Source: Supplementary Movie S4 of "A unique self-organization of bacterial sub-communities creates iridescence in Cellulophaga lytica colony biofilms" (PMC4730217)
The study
The authors look for the physical cause of the coloured, glitter-like ("pointillistic") reflections from colony biofilms of the gliding marine bacterium Cellulophaga lytica, using optical microscopy, spectrophotometry, electron microscopy, image analysis and optical modelling.

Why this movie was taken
It is part of the basic optical description of the colonies. Strain CECT 8139, isolated from a sea anemone surface, was streaked on marine agar and grown for 24 h at 25 °C. A Keyence digital microscope (x100) views the colony under epi-illumination, with the camera support at 90° to the plate. A VH-K20 lens ring is moved from right to left, so the light goes continuously from high to low incidence angle. No dye or fluorescent marker is described; colours are those of light returned by the sample. Single panel, 240 frames; frame interval, duration and scale are not given.

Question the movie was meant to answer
How does the appearance of the colony, at its edges and in its interior, depend on the angle of the incoming light?

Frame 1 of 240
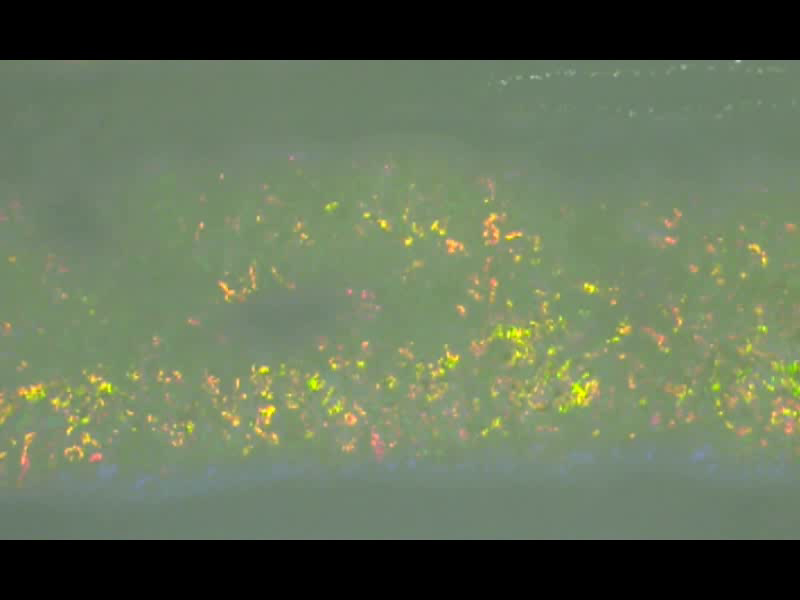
The subject is a day-old colony biofilm of *Cellulophaga lytica*, made of rod-shaped cells that glide over agar and spread as a thin film. Work on iridescent strains of this species shows that the rods can lie parallel and pack into hexagonal lattices, with spacing close to visible wavelengths. Such a lattice would act as a living photonic crystal: each ordered patch returns only the wavelengths allowed by its spacing, its tilt and the angles of illumination and viewing, without needing pigment. The moving light tests this, because structural reflections should switch on, off or change wavelength with incidence angle, while pigment colour should stay nearly constant.

At the starting angle, the colony is reflecting as many separate small domains. Saturated glints, mostly in the middle to long visible wavelengths, crowd a band just inside the near margin and thin out across the interior, which mainly returns a dull, diffuse light. Neighbouring glints differ in wavelength, so the film is probably a mosaic of differently oriented or spaced cell groups. The outermost rim instead gives a faint short-wavelength fringe, perhaps because its packing or surface slope differs. Non-glinting areas need not be disordered; their lattices may simply be misaligned for this illumination.

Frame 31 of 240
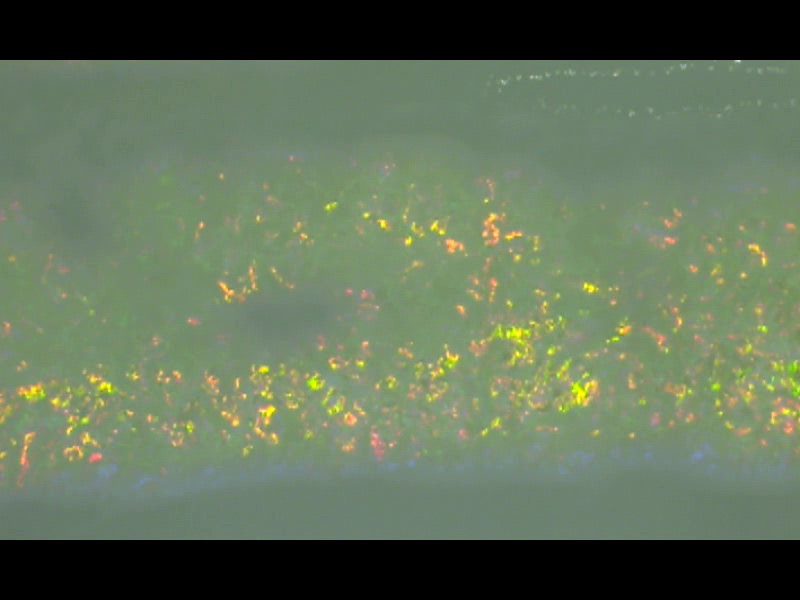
The colony did not visibly change: the same domains keep returning the same wavelengths from the same places, both in the crowded band inside the near margin and across the sparser interior, and the short-wavelength rim persists. The lens ring has probably not yet moved enough to alter the incidence angle, so this stretch does not yet separate structural colour from pigment.

It does provide a baseline. *C. lytica* cells can glide, yet no glint drifts, blinks or changes wavelength here, so the cell groups behind them hold their spacing and tilt over this interval, whose real duration is not given. Individual rods are not resolved, and some could still be sliding along their neighbours without disturbing the packing. With the domains this steady, a rapid change across the whole colony once the light moves would more likely reflect optical angle than cells rearranging.

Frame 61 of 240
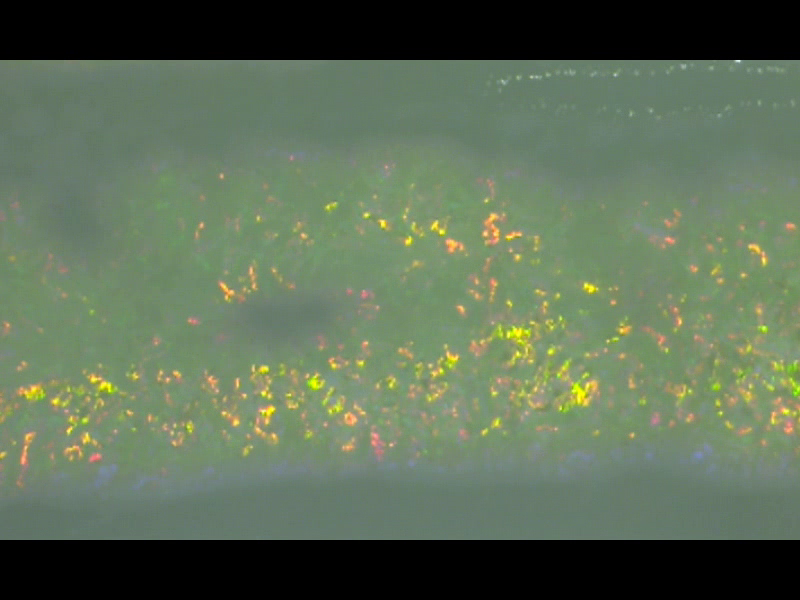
The bright domains hold their reflecting condition while the colony around them begins to respond. Each glint, from the crowded band inside the near margin to the scattered interior groups, keeps its place, shape and wavelength, so the cell groups behind them show no change in packing or tilt. The first departures come from other cells: the short-wavelength return from the rim weakens, and by the end of this stretch a barely visible middle-wavelength texture starts to rise in parts of the dull interior.

The lighting is probably already moving, because the bare agar beside the colony returns about 5% less light while its fine surface ridges glint more strongly. If so, the bright domains accept a small range of angles, as expected if each contains few cell layers or slightly misaligned rods. The changes are still too small to separate structural colour from pigment.

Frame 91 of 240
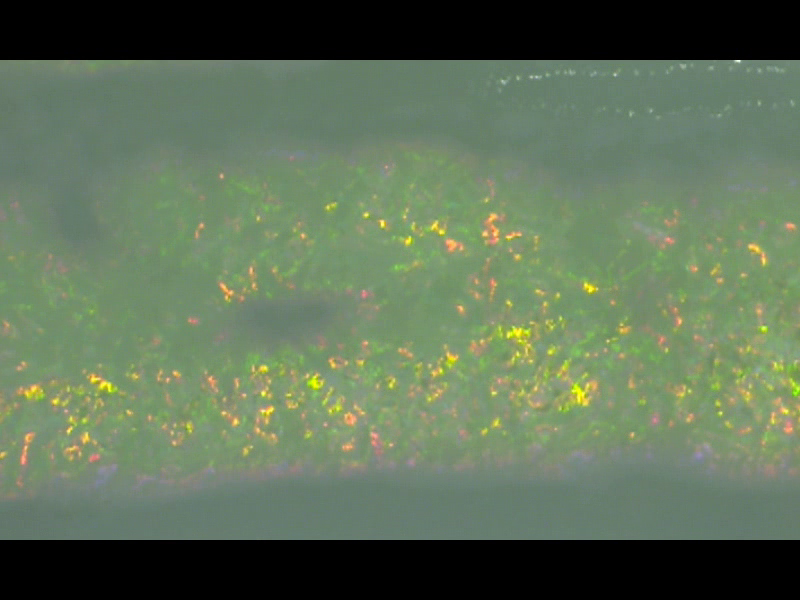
A second population of cell groups is now coming into its reflecting condition. Faint middle-wavelength glints, many of them fine, branching strands, build up gradually across the formerly dull interior and among the older domains. They appear in place over much of the colony at once, without spreading from a source, which fits a changing light angle better than rods gliding into new positions. This supports the earlier suggestion that dull areas can hold ordered cells that were merely misaligned. The strands may be trains of aligned rods or small ridges in the film; individual cells are not resolved.

The older long-wavelength domains mostly keep their places and wavelengths, so they either tolerate a wider range of angles or still receive some light from the original direction. At the near rim, the short-wavelength return weakens while small longer-wavelength specks emerge, so the edge responds differently from the interior. Selective switching favours structural colour, although no single domain has clearly shifted wavelength yet.

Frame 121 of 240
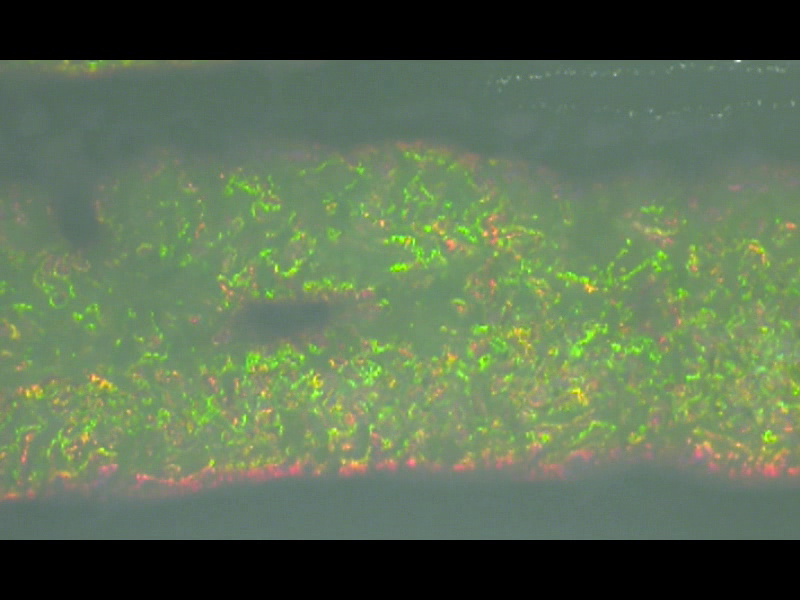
The colony's ordered cell groups are being handed from one reflecting condition to another. Middle-wavelength strands brighten steadily in place until they dominate the interior, while the older glints at longer wavelengths dim where they stand. The new strands mostly occupy sites between the old domains rather than on top of them. This looks like a cross-fade between neighbouring lattices with different tilt or in-plane direction, not each lattice sliding smoothly in wavelength, although some domains may do both.

The near rim switches in step with the interior: scattered long-wavelength specks join into a nearly continuous line where the short-wavelength fringe had been. Rim cells therefore meet a different reflecting condition from the interior's over the same range of light positions, perhaps because the film thins and slopes there or because rods align along the edge. A separate patch of growth beyond the far margin lights up too, so the changing light is a better common cause than gliding or pigment synthesis. The dark gaps inside the colony stay unlit, like bare agar, so they probably hold few or no cells.

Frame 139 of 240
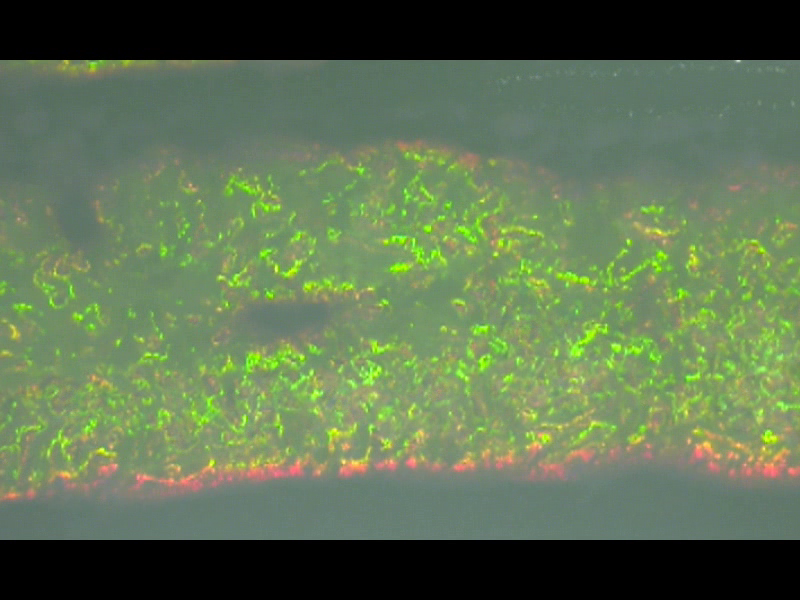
The colony is completing most of its handover to the new reflecting condition. The last long-wavelength domains inside the film, including the cluster below the far margin and those scattered behind the near rim, fade gradually in place until only faint traces remain. The middle-wavelength strands keep their shape and nearly the same wavelength but brighten clearly, so that the strongly reflecting area grows by about 45%. Most old domains lose intensity rather than sliding through intermediate wavelengths, which strengthens the cross-fade reading: separate lattices, each with its own orientation, leave or enter their reflecting condition as the light moves. Cells need not rearrange.

The rim reflection strengthens, grading from long wavelengths at the outermost cells to middle wavelengths just inside. A fainter long-wavelength edging also lines parts of the far margin and the cell-poor gap. Margins that probably slope in opposite directions thus share a similar response, so slope alone, suggested earlier, is a less complete explanation. Edge cells may also differ in spacing, layer number or alignment, which this view cannot resolve.

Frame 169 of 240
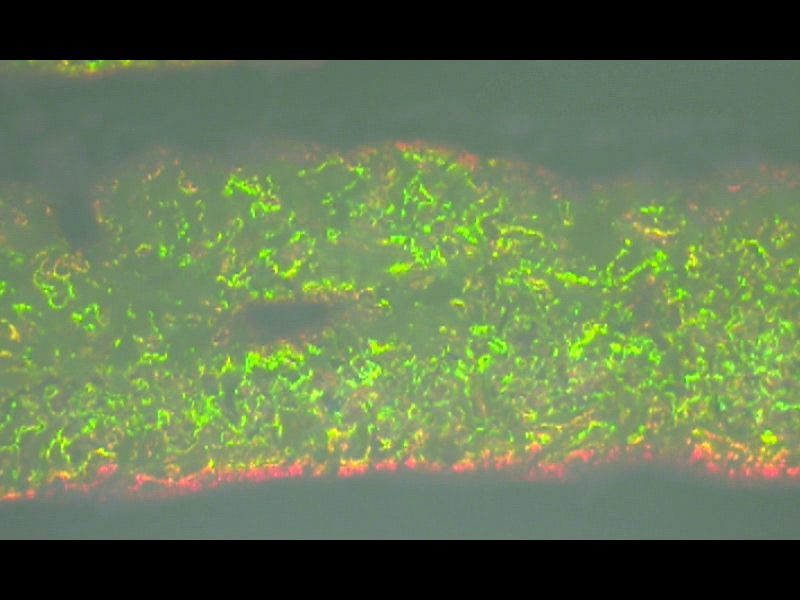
The colony finishes its handover and only then settles. Until about frame 160 the interior strands keep brightening in place, enlarging the strongly reflecting area by roughly another quarter, and the long-wavelength edging of the rim and far margin strengthens, while the last long-wavelength glints among the strands fade out. A few small patches below the cell-poor gap turn dimly short-wavelength; these could be weaker cell groups entering their own reflecting condition. A slight rise in overall lighting adds to the brightening, but cannot explain why some sites fade.

The colony and the lighting come to rest together: surface glints on the bare agar die out and its shading stops changing as the strands level off, so the ring has probably stopped. Cells bordering the gap repeat the rim's order, with long wavelengths at the edge and middle wavelengths farther in. Something shared by colony edges, perhaps spacing, layer number or alignment, may cause this, but edge direction also matters: in the study's plate-rotation movie on the same medium with added ink, one rim changes from short to long wavelengths as it turns to face the other way. No gliding or rearrangement is detectable.

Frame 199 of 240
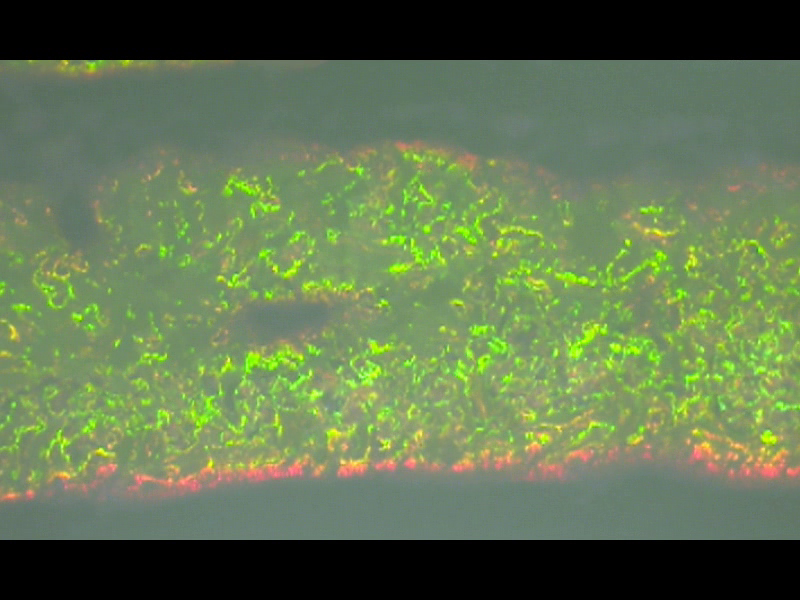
The colony shows no visible change: the interior strands, the long-wavelength rim and the graded edging around the cell-poor gap all hold their positions, shapes and wavelengths. Even the weak short-wavelength patches below the gap persist without growing, so nothing here supports the idea that they mark cell groups progressively entering their reflecting condition.

Because strong and weak domains, edge and interior, and the shading of the bare agar are all steady together, the lens ring has probably stopped. This plateau therefore says nothing about how wide a range of angles the strand lattices tolerate.

The standstill is still informative. If gliding or repacking had driven the handover, some continued drift or flicker among domains might be expected; instead, the reflections settled with the light. This fits cell groups whose spacing and tilt stay fixed while illumination selects which ones reflect, although sliding of single rods within a lattice would go unseen.

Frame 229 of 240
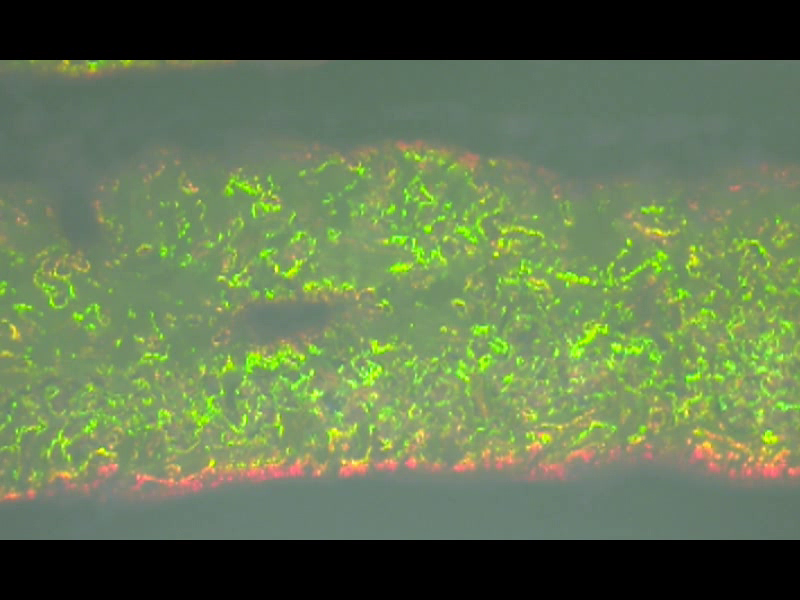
The colony did not visibly change: the interior strands, the long-wavelength rim and the edging around the cell-poor gap all hold their places and wavelengths, with only flicker-level differences. Its ordered cell groups therefore remain stable under what is probably a stationary light, as they did before the handover.

Steady phases on both sides of one coordinated switch make illumination angle the best explanation, with no need for gliding, growth or new pigment. The end state also shows that edge and interior responded in opposite directions: the rim went from short to long wavelengths, while the interior's dominant return went from longer to middle wavelengths. A single uniformly oriented lattice would not easily do both, so the edge cells probably differ in tilt, spacing or layering. This movie cannot tell which, because it does not resolve the packing of the rods.

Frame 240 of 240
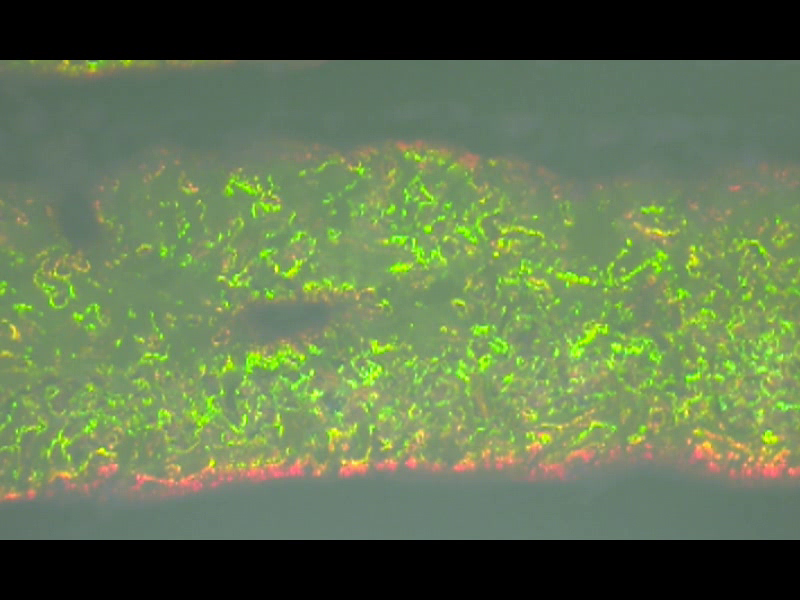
The colony did not visibly change: interior strands, long-wavelength rim and gap edging all keep their places and wavelengths to the last frame, so the cell groups behind them hold their packing and tilt under light that is probably still stationary.

The movie therefore answers its question qualitatively: the colony's appearance depends on light angle, and its edges and interior depend on it differently, switching over the same stretch but to different wavelengths. It does not show the light returning to its starting angle, so whether this colony's original pattern comes back remains untested here. The study's plate-rotation movie on the same medium with added ink offers a parallel check: much of the glint pattern comes back after a full turn, as expected of cell groups that stay put. Linking each reflection to a particular lattice spacing or orientation would need measured angles and spectra, plus electron microscopy of the rods.

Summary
*Cellulophaga lytica* rods glide over agar as a thin film. Other work on iridescent strains shows that they pack into hexagonal lattices in randomly oriented domains [PMC12376047], which return wavelengths set by spacing, orientation and the light and viewing angles. Here the day-old colony behaves like a mosaic of such lattices, although single rods are not resolved. Times are frame numbers only, as the interval is not given. From frames 1 to about 50, scattered domains return mainly middle to long wavelengths, crowded inside the near margin, with a faint short-wavelength rim. Middle-wavelength strands then begin to appear in place across the formerly dull interior, barely at frame 61 and plainly by 91; by frames 121–139 they dominate, most older domains fade, and the rim becomes a long-wavelength line. Brightening continues to about frame 160, after which colony and lighting stay steady to frame 240. Fixed cell groups being selected by the moving light explain this best; gliding, growth or new pigment are not needed, though sliding of single rods would go unseen.

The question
The movie answers partly: clearly in kind, not in measurement. The colony's appearance depends strongly on light angle, and edge and interior depend on it differently. Between about frames 60 and 160, the interior passes from sparse middle-to-long-wavelength domains to dense middle-wavelength strands, while the rim passes from faint short to strong long wavelengths. The two switch together, each half-way at about frames 115–120. Incidence angles are not displayed, so neither state can be assigned an angle; the high-to-low direction comes from the background. The light is not seen returning, and brightness and direction of illumination also changed somewhat, as the bare agar shows.

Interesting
First, cells bordering the internal gap repeat the outer rim's order, long wavelengths at the edge and middle farther in (frames 139–240). Being at an edge, through thickness, spacing or alignment, may set the reflection, but the study's plate-rotation movie on the same medium shows one rim going from short to long wavelengths over half a turn, so the direction an edge faces matters too. Moderately sure of the pattern, unsure of the cause. Scratching a gap into a colony, then combining spectra with electron microscopy, would test it.

Second, the later domains form branching strands, whereas the earlier ones are mostly compact. Strands could be trains of aligned gliding rods or ridges in the film. Low confidence. High-magnification imaging of the same strands, surface profiling and gliding-deficient mutants could distinguish these.

Third, sites bright early fade while others light up, with little overlap between the two sets and little wavelength shift within a domain. This suggests neighbouring lattices with distinct tilt or in-plane direction. Moderate confidence, since overlapping domains could hide shifts. In the rotation movie much of the pattern returns after a full turn, which supports cells staying put. Measured angle steps with single-domain spectra and a return sweep of the light would test the rest.

